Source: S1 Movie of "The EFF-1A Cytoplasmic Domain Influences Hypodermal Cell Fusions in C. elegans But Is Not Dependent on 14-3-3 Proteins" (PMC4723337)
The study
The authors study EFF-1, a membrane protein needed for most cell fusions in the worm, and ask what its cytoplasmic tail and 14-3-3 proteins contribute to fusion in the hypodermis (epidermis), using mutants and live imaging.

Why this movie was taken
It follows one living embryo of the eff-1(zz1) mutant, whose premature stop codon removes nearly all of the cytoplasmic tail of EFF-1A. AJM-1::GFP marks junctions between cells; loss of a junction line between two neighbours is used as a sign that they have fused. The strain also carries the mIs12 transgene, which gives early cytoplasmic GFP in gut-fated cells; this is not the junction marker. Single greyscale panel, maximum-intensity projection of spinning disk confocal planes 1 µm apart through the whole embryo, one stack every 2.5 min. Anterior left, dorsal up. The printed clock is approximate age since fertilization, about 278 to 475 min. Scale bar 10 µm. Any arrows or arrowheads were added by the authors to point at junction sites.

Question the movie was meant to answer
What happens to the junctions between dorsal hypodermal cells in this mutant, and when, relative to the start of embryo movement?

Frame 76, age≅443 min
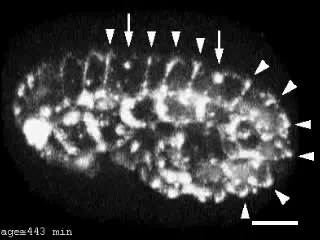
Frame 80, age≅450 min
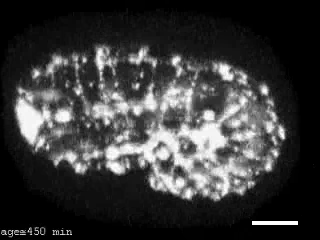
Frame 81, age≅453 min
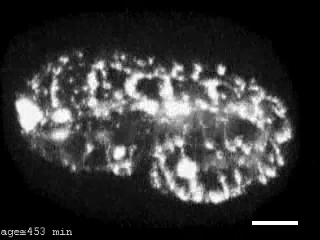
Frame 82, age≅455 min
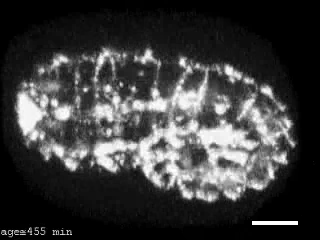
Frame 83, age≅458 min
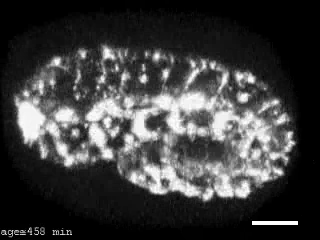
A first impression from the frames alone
A fixed order of remnant, three borders, remnant traces both fusion sites through the rolls and shows the borders between them surviving. Seen: at 443 min the authors' two arrows flank three arrowed retained borders, and the anterior AJM-1 spot lies almost directly dorsal to a thick C-shaped seam border. At 465 and 473 min, and less clearly at 458 and 468 min, I can again read a mid-body spot, three transverse lines and a posterior spot. The mid-body spot again lies above the C at 465 and 473 min. Rough readings from the contact sheets put the two spots about 18 to 22 µm apart from 448 to 475 min. Inference: keeping order, number and landmark together makes chance matching unlikely. The identity the notes left uncertain therefore becomes probable, and three specific borders probably stay unfused for over 20 min after movement begins. This makes the partial-fusion result much firmer than a general impression of persisting lines.

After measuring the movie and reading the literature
Three skin-cell borders outlast the start of movement
In one worm embryo whose cell-fusion protein lacks its inner tail, what look like the same three back-skin cell borders, between two sites where borders had already broken down, are still there about 23 minutes after the embryo starts to move, a stage at which one comparison embryo with normal fusion protein has lost such borders.

What cannot be settled comes first. No other zz1 movie exists here, no reporter of cytoplasmic mixing was filmed with it, and the borders cannot be tracked through every roll. At 473 min, the last readable frame, the landmark match is at background and the order test is weak (9 of 119).

The dorsal epidermal cells of a worm embryo normally merge into the hyp7 syncytium, and the junction lines between them vanish. In this eff-1(zz1) embryo, whose EFF-1A lacks nearly all its cytoplasmic tail, the authors mark two vanished junctions with three kept ones between them at 443 min. The question was whether that pattern can be recognised once the embryo rolls.

Movement begins at 448-450 min, when frame-to-frame change doubles. Just before, a posterior junction shrinks from line to rod to round spot, so that spot is a seen remnant. Afterwards the order spot, three lines, spot is complete in 3 of 11 frames: 458, 465 and 473 min. The second and third borders stay joined by a dorsal arch in two of those three frames and at 468 min, and the mid-body remnant stays in a gap of double width. With a fixed criterion for continuous lines, three stand at the expected places in 6 of 11 frames; my by-eye count was 9. Scrambled versions of the pattern rarely match as well in 4 of 11 frames, and the C-shaped seam border is recovered in 2 of 11. Ridge counts alone are not specific, because two frames with other views also give three or more.

In the one control movie with this marker, ftt-2 null with normal EFF-1, hyp7 after movement holds many puncta and no equally strong line behind the normal anterior boundary, in 2 of 2 frames measured. The puncta also show that spots alone identify nothing.

So, in one embryo, three junctions very probably last to 465-468 min and probably to 473 min, about 23 min into movement. That they are unfused is inference, because AJM-1 reports junctions. Why these borders remain is untested.

The paper prints the 443 min pattern and counts fusions before movement; the passages and figures I opened give nothing later for zz1. Nearest in print, PMC5612239 reports hyp7 borders outlasting the normal time in eff-1 null and actin-regulator knockdown embryos. What is left is a small extension of the authors' result. This embryo lost two borders against a mean of about 0.6, so it may not be typical. A stall this long fits a little awkwardly with the "slight" delay of the discussion, but one embryo cannot decide that.

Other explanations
1. Chance matching of unrelated spots and lines. For: new puncta appear after 450 min; S6 hyp7 is full of puncta; ridge counts of 3-5 also arise in 81 and 90. Against: order, arch, gap width and C agree in 83 and 86. About 0.15 for the lines, 0.3 for the spots.

2. Lines from the other body side in the whole-embryo projection. For: 81 and 90 show other views, and depth is lost. Against: in 83 and 86 the C moves with the dorsal pattern. About 0.07; not excluded at 473 min.

3. Normal permanent boundaries. For: S6 keeps two transverse lines after movement. Against: both lie anterior (about 61 and 109 px in frame 155), and behind them the line criterion finds no ridge scoring 1.0 or more in 0 of 2 S6 frames, against three in 82, 83, 85, 86, 87 and 89. It does find weak ridges (0.82-0.95) in S6 from puncta. About 0.04.

4. Membranes fused but junction clearance late. For: AJM-1 marks junctions only. Against: no evidence in this movie; untested. About 0.25.

5. Held frames mimicking persistence: true of 67-77 only; 78-90 all differ. Excluded after onset.

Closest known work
PMC4723337 (source; passages and Figs 1, 3, 4, 5 and S1 opened): the same embryo, two sites and borders at 443 min. It stops before movement.

PMC5612239 (nearest independent paper; passages opened): at the twofold stage, by DLG-1::TagRFP, wild type keeps 4±1 hyp7 borders, eff-1(ok1021) keeps all, and WASP or Arp2/3 RNAi delays about 8-9 fusions. Same: some hyp7 borders outlast the normal time when fusion is weakened. Differs: other perturbation, counts and not named borders.

PMC12772960 (passages opened): AJM-1 borders persist to adulthood in strong eff-1 mutants, weaker defects are partial. Differs: larvae and adults, no zz1.

PMC4764590 (search listing only): software for untwisting moving embryos.

Left as new: only that, in one zz1 embryo, three given borders between two remnants can be matched for about 23 min beyond movement onset.

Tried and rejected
Whole-template tracking through the rolls: works on 64-78 (NCC 0.80-0.95) but fails or lands in the wrong place in 81, 82, 84, 85, 88 and 90, so there is no continuous track. Counting continuous ridges as an identity test: rejected, since 81 and 90 also give 3-5 and spots can score as lines; it is used only at expected positions. My by-eye count of 9 of 11 frames: narrowed to 6 of 11. The seam C at 473 min: seen by eye, not above its mirror control. Spots alone as proof of fusion sites: rejected because of S6 puncta. Dating the mid-body loss: border edge-on before about 428 min. Brightness of the kept lines: saturation rises from 2.4% to 4.3%, so no conclusion. Generalising to zz1: this embryo has two lost borders against a plotted mean of about 0.6, so it may not be typical.

